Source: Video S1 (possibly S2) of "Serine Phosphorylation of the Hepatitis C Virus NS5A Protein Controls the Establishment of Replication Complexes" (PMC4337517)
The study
The authors work on NS5A, a nonstructural protein of hepatitis C virus (HCV, JFH-1 strain) involved in genome replication and virion assembly. They mutate serine 225, a phosphorylation site, to alanine (S225A, cannot be phosphorylated) or aspartic acid (S225D, mimics phosphorylation), and examine the virus and its proteins in human hepatoma Huh7 cells.

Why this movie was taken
It belongs to a set of three live-cell confocal recordings of HCV-infected cells with wild-type, S225A or S225D virus. The file's caption does not say which virus is shown; file order suggests wild type, but this is unsure. Green is NS5A tagged with Emerald GFP. Single panel; 200 frames; the printed clock runs from 0.0 to 3.6 min (about 1.1 s per frame). Scale bar 10 µm. Two thin white outlines, one inside the other, are drawn on the image and are not explained in the text.

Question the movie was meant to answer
Where are the NS5A-positive structures in the cell, and how, if at all, do they move over a few minutes?

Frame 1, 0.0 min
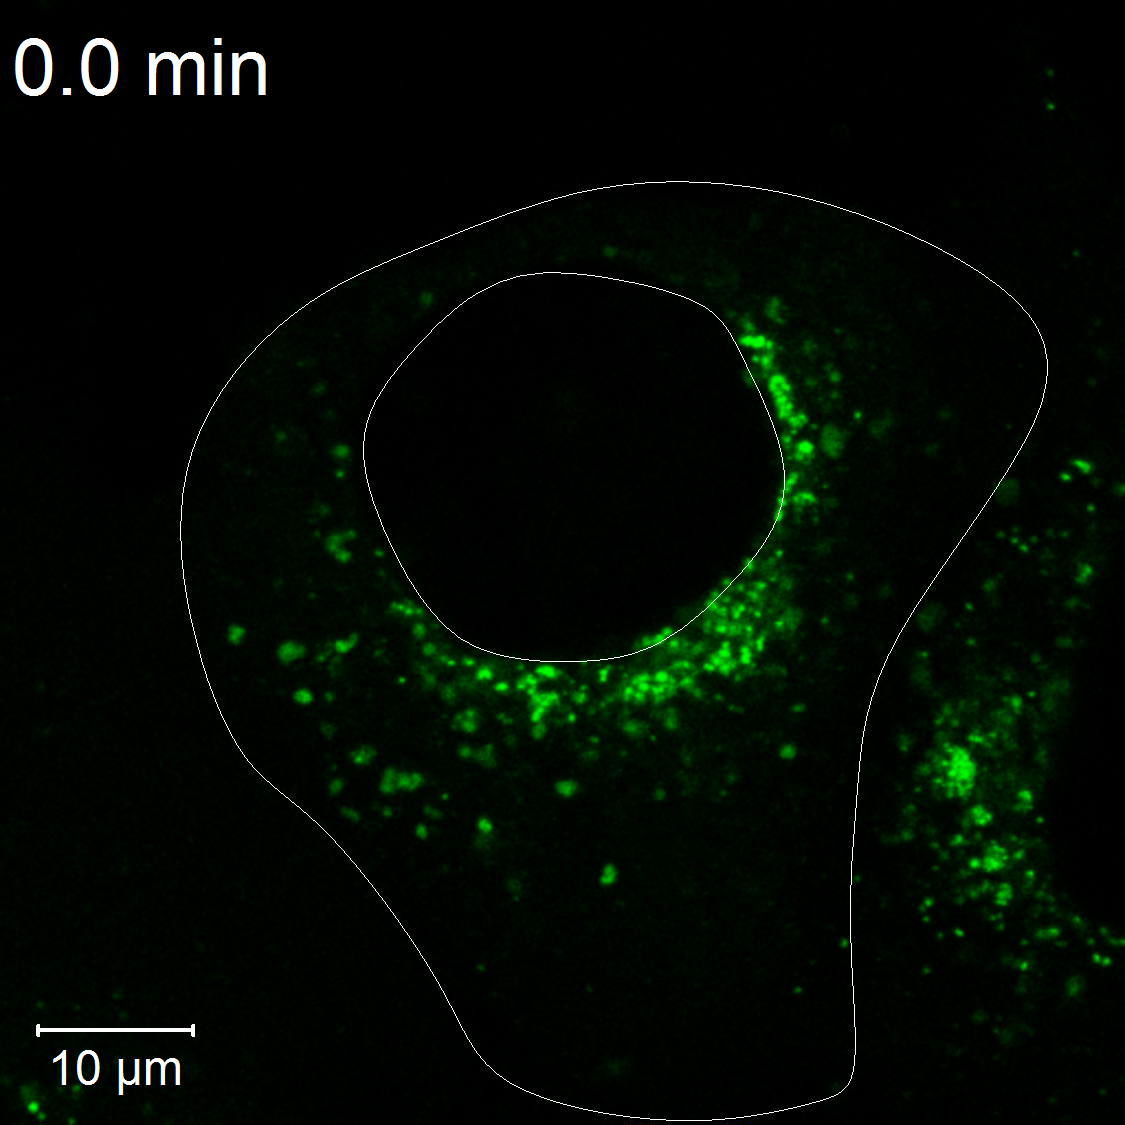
This Huh7 cell is probably using NS5A on remodelled membranes around one side of its nucleus. NS5A is a phosphoprotein that an N-terminal amphipathic helix anchors to the cytoplasmic face of membranes. In other work it binds viral RNA and host factors on ER-derived replication membranes, and meets core protein at lipid droplets, where assembly begins. Phosphorylation around serine 225 is thought to tune these roles, so the S225A and S225D mutants ask whether it also controls where NS5A gathers and how it travels, which for wild-type virus is known to involve microtubules.

The inner outline probably marks the nucleus, which excludes NS5A-GFP, and the outer one the cell edge. NS5A is concentrated in discrete foci with little diffuse signal, as expected of a membrane-bound protein. Small, bright foci crowd into a crescent against the nucleus, while larger, dimmer bodies about 1 µm or more across lie scattered farther out, and the periphery is nearly empty. The crescent may be ER-rich replication membrane and the larger bodies NS5A around lipid droplets or clustered vesicles, but no second marker confirms either. The neighbouring cell also carries NS5A foci. One frame cannot show which structures are mobile, nor which virus this is.

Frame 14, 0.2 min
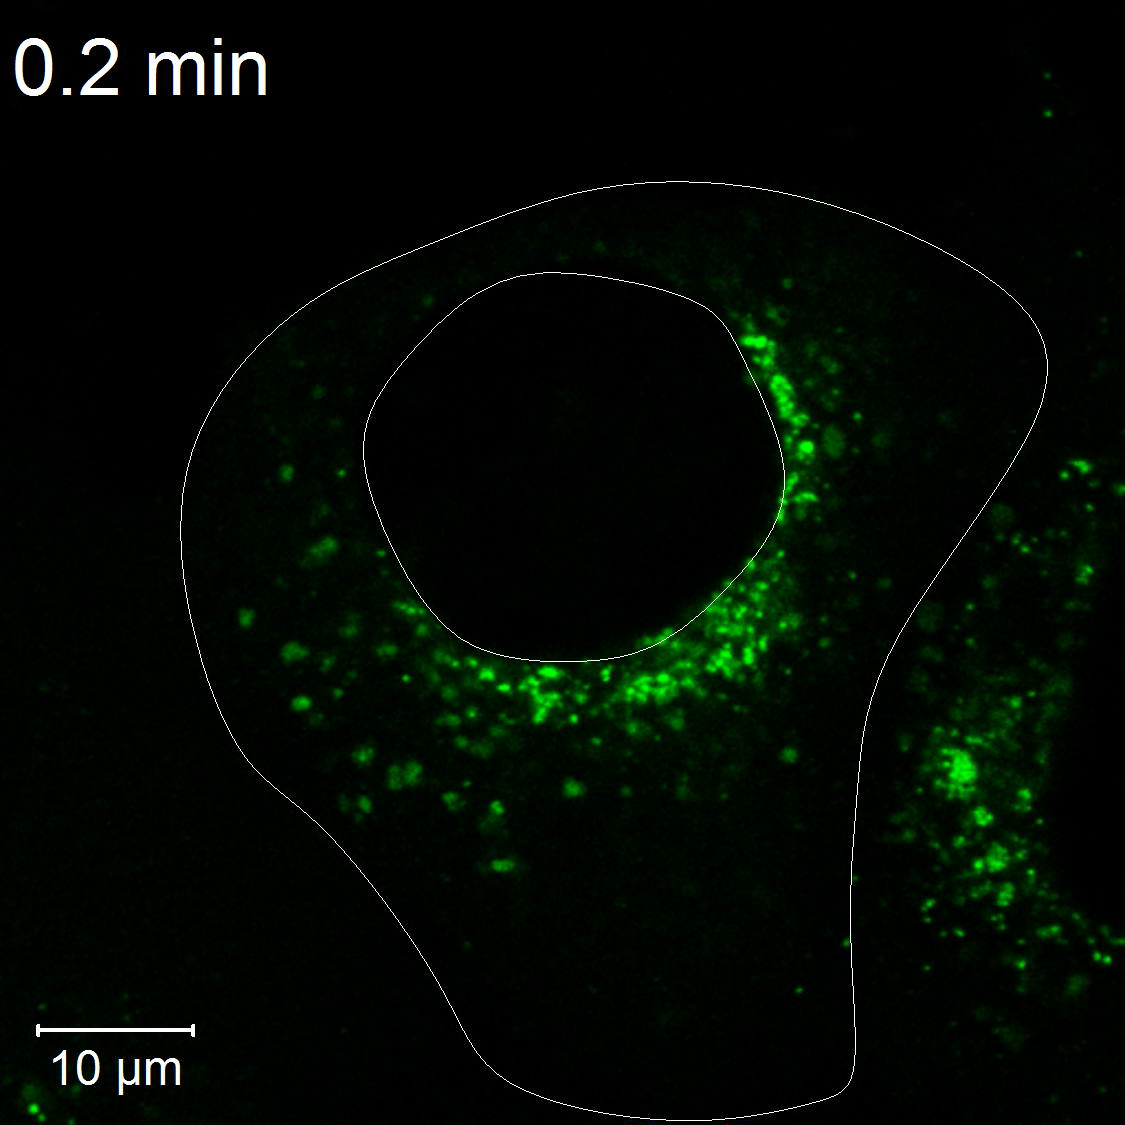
The cell moves some NS5A-bearing structures while holding others in place, and this begins to separate the two populations. One of the larger bodies, outlying below the nucleus, stays almost still for the first several seconds, then runs sideways. It covers nearly 7 µm in all, at roughly 0.5 to 1 µm/s at its fastest. That pause, then a sustained run in one direction, fits microtubule motors far better than diffusion, which would be slow and undirected for a body this size. The run keeps about the same distance from the nucleus, so it is neither clearly inward delivery nor outward export. The cargo stretches along its path, perhaps because the membrane cluster deforms under pull, although scanning a moving object could exaggerate this.

Other outlying bodies shift by about a micrometre or change shape, while the juxtanuclear crescent keeps its pattern, as expected of NS5A on anchored ER membranes. In replicon cells, small NS5A structures were the fast ones, so size alone does not predict mobility here.

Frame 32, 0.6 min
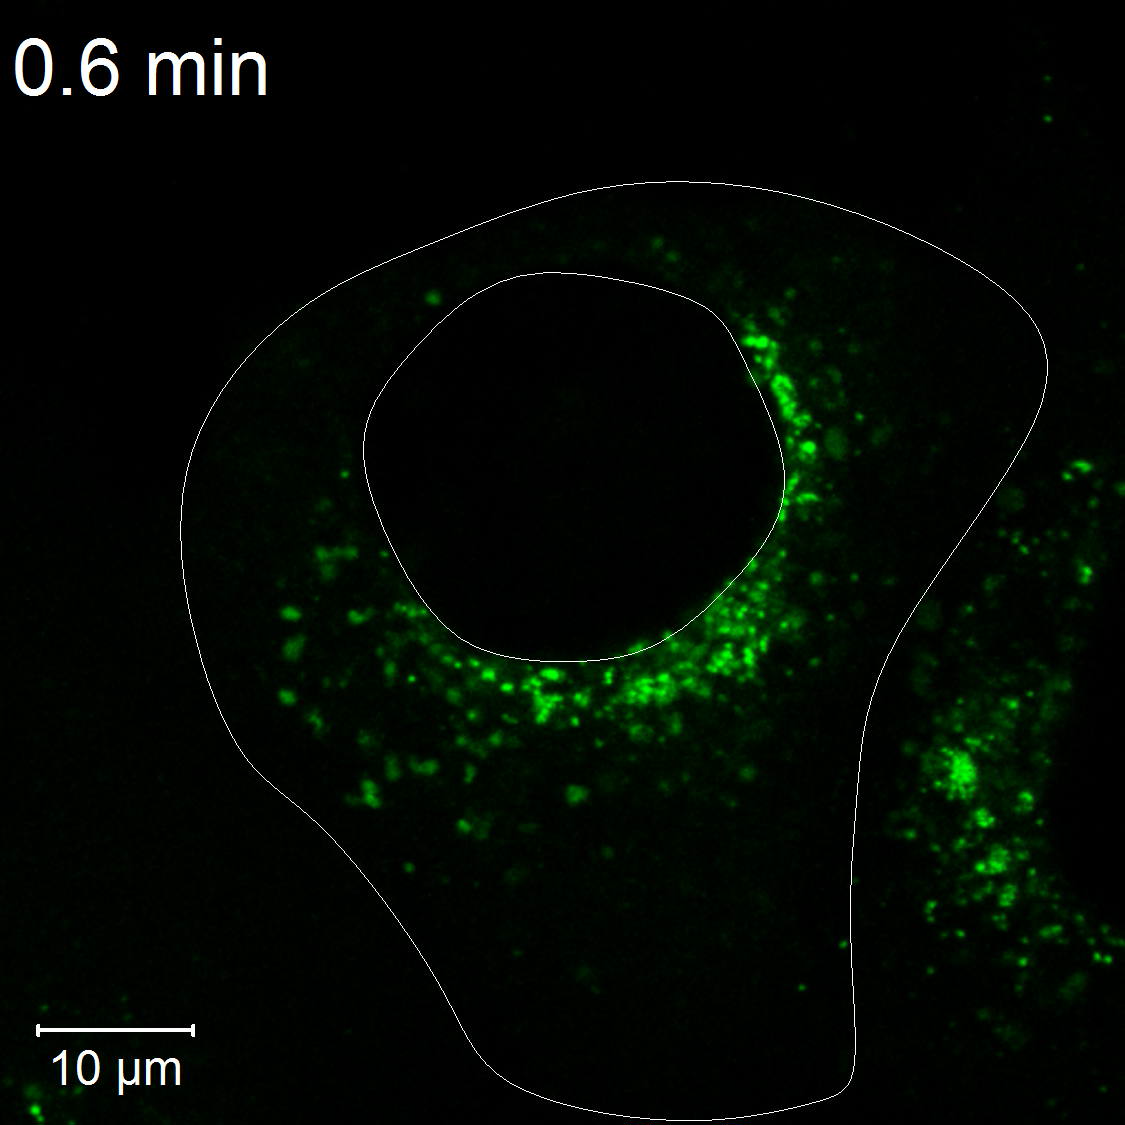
The larger NS5A bodies keep travelling in bouts, and the earlier runner now shows both its run and its stop. It moves on around the cell, averaging about 1 µm/s with a burst near 1.7 µm/s, then slows after some 6 µm and creeps the last 2 to 3 µm in beside other bodies. There the foci draw close enough to be hard to separate, so clustering or tethering is likely, but fusion cannot be judged.

Other bodies start independently. The outermost one waits several seconds, then shifts almost 3 µm toward the nucleus, and another above it steps about 2 µm inward before fading, probably out of the focal plane. Neighbours moving on separate schedules argue against whole-cell drift or bulk cytoplasmic flow, and suit motors that engage and release individually. The inward steps could be dynein-driven, but without labelled microtubules their polarity is unknown.

The juxtanuclear crescent still holds its pattern, as does one large outlying body, so being peripheral does not by itself make a structure mobile.

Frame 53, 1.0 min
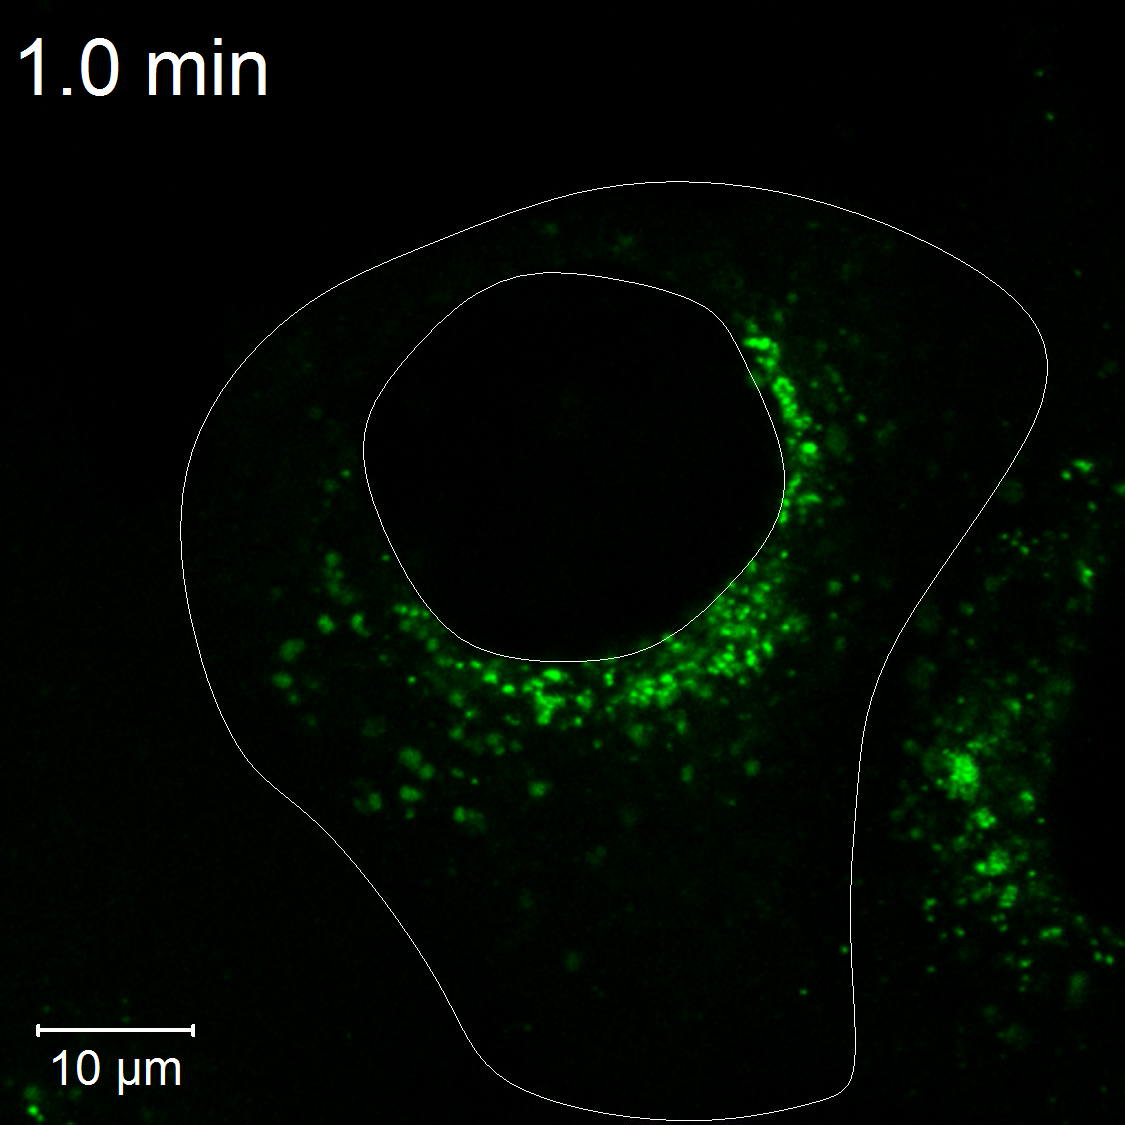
The larger NS5A bodies go on switching between holding and moving, and one that had held still now joins in. The big outlying body below the nucleus stays within about a micrometre for most of the interval, then shifts roughly 2 µm sideways within a few seconds. Its earlier immobility was therefore a pause, perhaps tethering or inactive motors, and does not mark a permanently fixed class.

On the flank, another body moves about 3 µm inward over roughly 10 s, then stalls beside a neighbour. At about 0.3 µm/s on average it is slower than the earlier runner, which could reflect brief stops, drag or opposing motors.

Farther out, an elongated body resolves into two that separate by more than 2 µm, so some large bodies are probably loose clusters; scission remains possible. A nearby group turns from a transverse bar into a radial chain, again suggesting loosely linked parts.

The crescent keeps its pattern, which argues against cell drift and still suits anchored membranes.

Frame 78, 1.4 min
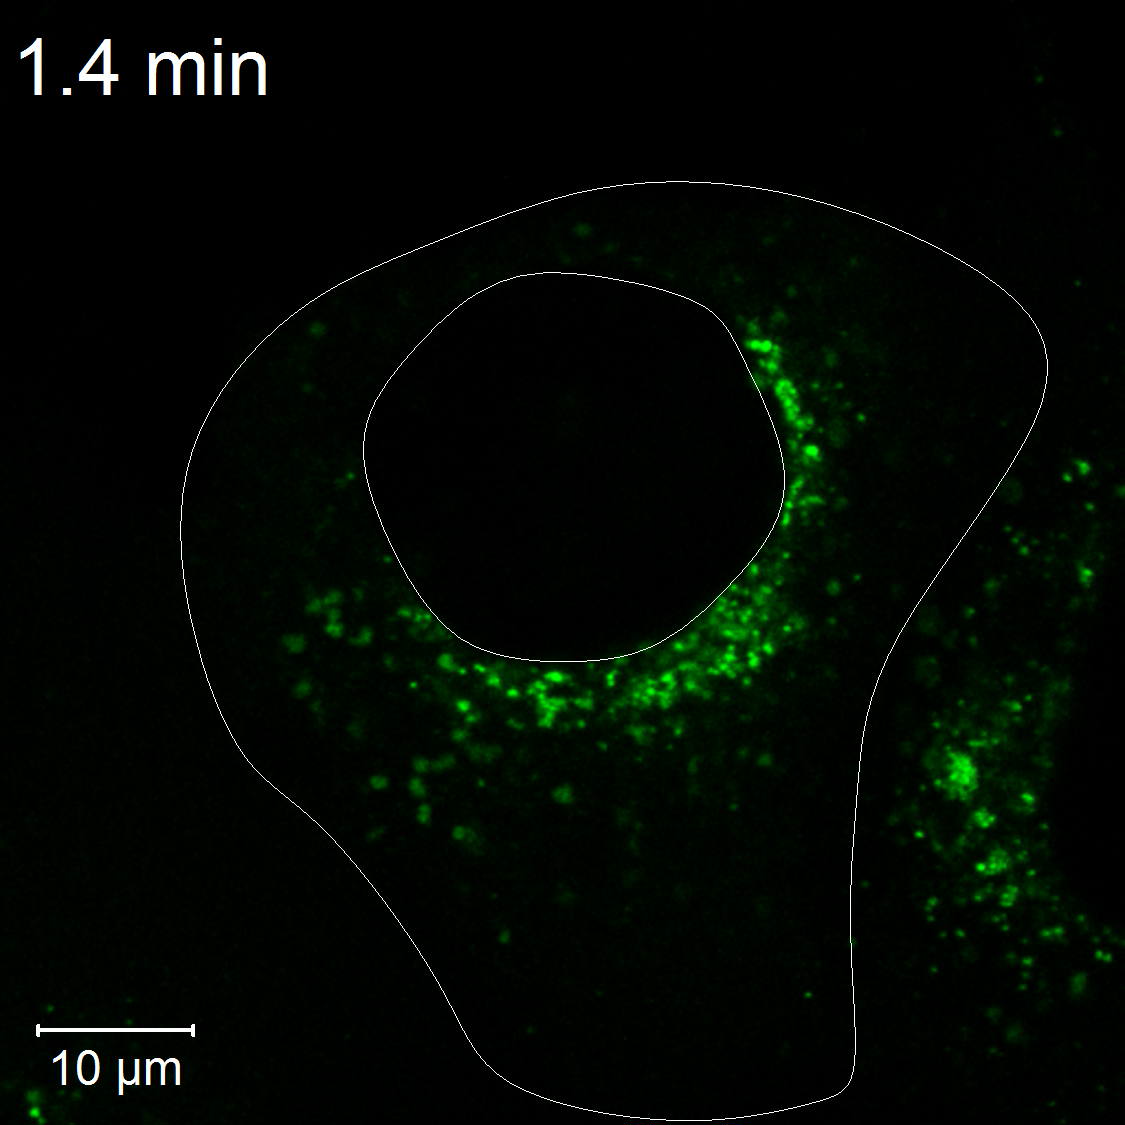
The cell now sends an NS5A structure outward, the first long run away from the nucleus in this recording. A small focus waits beside a larger outlying body below the nucleus, slides past it, swings briefly back, then leaves for the cell's lower extension. It covers nearly 7 µm in about 4 s, averaging 1.6 µm/s and peaking near 2 µm/s, then hovers, while the larger body barely moves. That speed rules out free diffusion and suits a microtubule motor, probably kinesin if plus ends point outward. The focus was already separate before it came alongside, so it was probably a passing or briefly tethered cargo and need not have split from the larger body by fission.

At the start of the interval a dim body in the same extension moves about 3 µm toward the nucleus in 6 to 7 s, so traffic here runs in both directions.

On the flank, the radial chain gathers early into a compact group, then spreads into an arc that links up with its neighbours, so these contacts are flexible. The large body that had stepped sideways returns about 1.5 µm toward its old place and stalls, as if a tether recoiled or an opposing motor took over.

The juxtanuclear crescent keeps its pattern, again consistent with anchored membranes.

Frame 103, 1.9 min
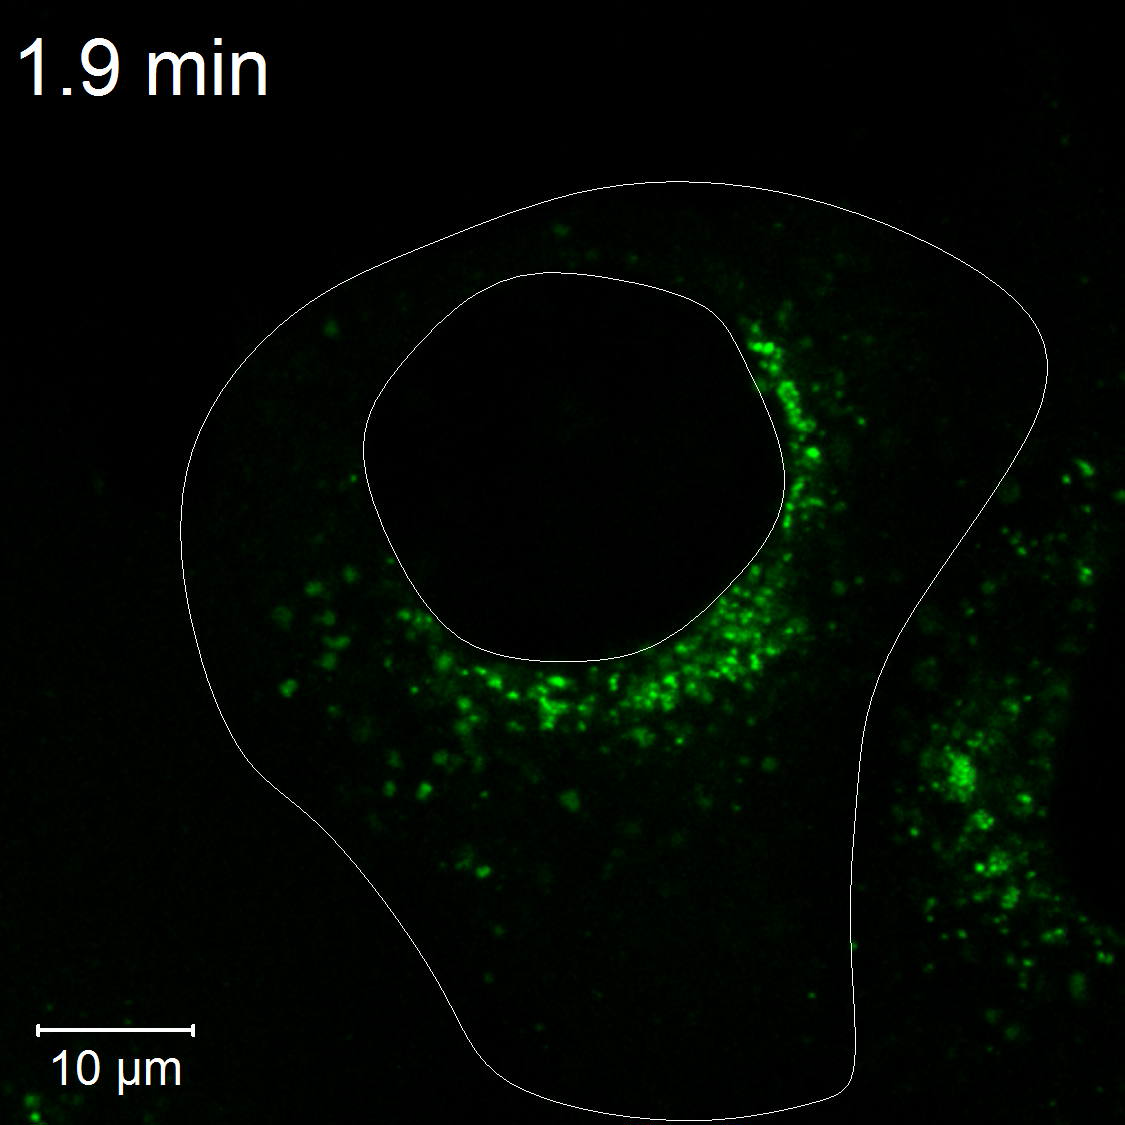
The cell reverses the outward-running NS5A cargo, so delivery into the lower extension is not one-way. The focus first advances about 4 µm farther, at roughly 0.5 µm/s before nearly stopping. After holding for several seconds near its farthest point it turns and runs back toward the nucleus, covering between 5 and 6 µm in about 6 s. A turn that sharp, with a return near 1 µm/s, suits dynein taking over from kinesin on the same cargo, although motors and tracks are unlabelled.

While that cargo is still far out, a second small focus leaves from near the same larger body. It runs about 6 µm outward in roughly 5 s, at up to nearly 2 µm/s, then parks. The two foci are visible together, so their opposite runs are separate events.

The larger body's bright part shifts sideways, then about 2.4 µm outward at some 0.3 µm/s, and parks beside a dimmer remnant. A loose cluster coming apart seems likely, though fission remains possible.

On the flank, the linked arc gathers, then disperses. One of its bodies runs about 5 µm around the cell in some 9 s, so those contacts were reversible. The juxtanuclear crescent keeps its pattern.

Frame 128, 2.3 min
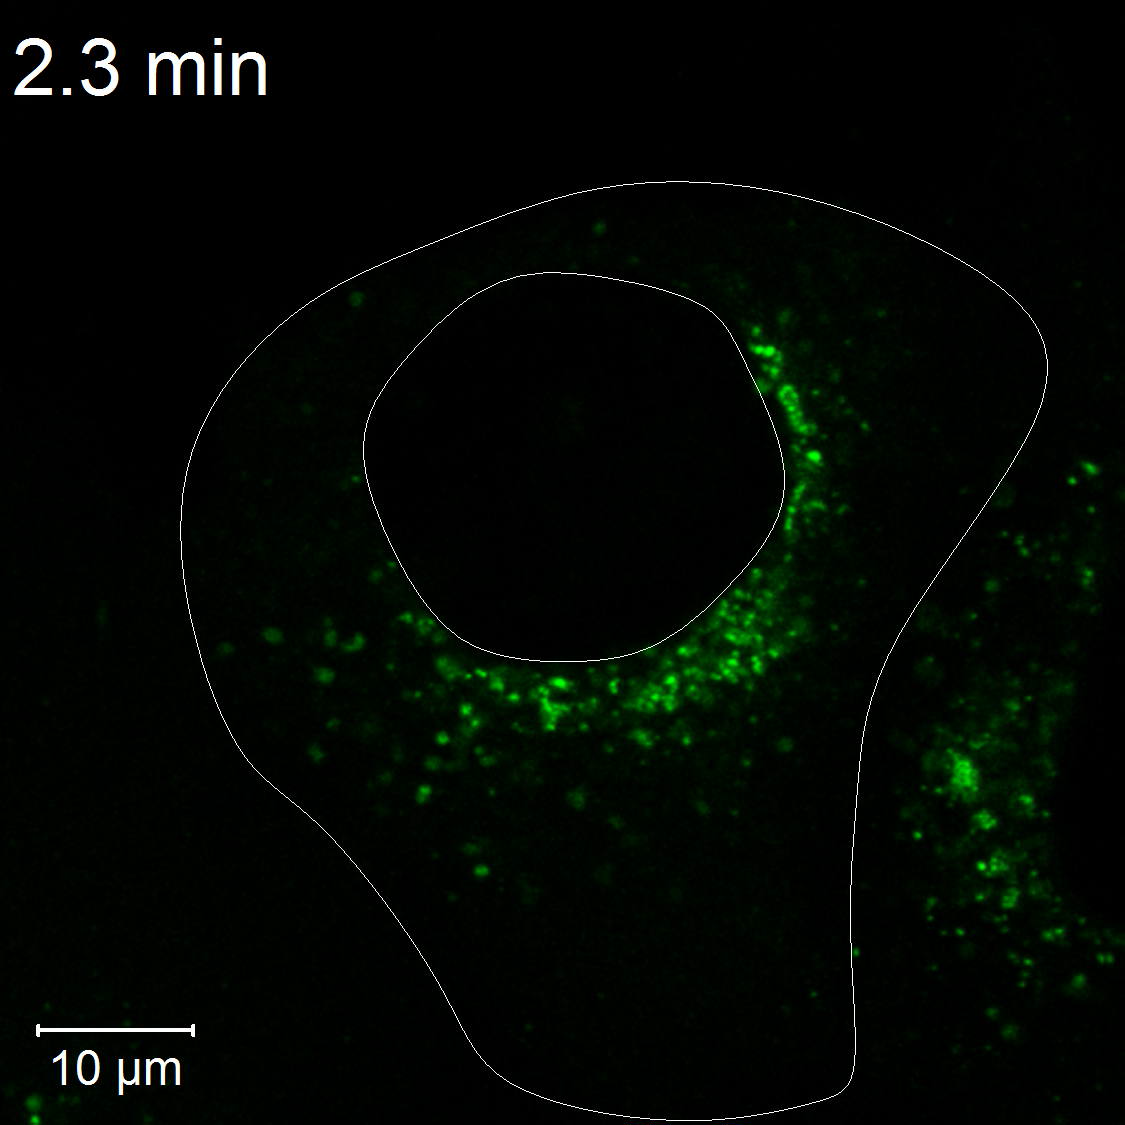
The cell brings both small NS5A cargoes back from the lower extension, so outward trips here end in return. The first hovers for a few seconds, then runs inward more than 5 µm at about 1 µm/s, passing the brighter parked focus. The second holds its place for more than 20 s after its outward run, then also heads inward. It covers over 3 µm in about 2 s, pauses, steps about 2.5 µm more, and ends almost 6 µm nearer the nucleus. Abrupt starts after long holds fit motors engaging on tethered or idle cargo, and inward runs suggest dynein, unproven here. The brighter focus itself stays within about 1 µm.

The flank is active too. One body holds for over 15 s, then steps almost 2 µm toward the nucleus. Another moves about 4 µm around the cell, speeding up from rest to some 0.7 µm/s, and a dim one moves about 3 µm toward the cell edge. Movement therefore runs inward, outward and sideways at the same time.

A faint body on the NS5A-poor side of the nucleus steps nearly 2 µm parallel to the rim, so tracks probably reach this side. The crescent keeps its pattern, so these moves are not whole-cell drift.

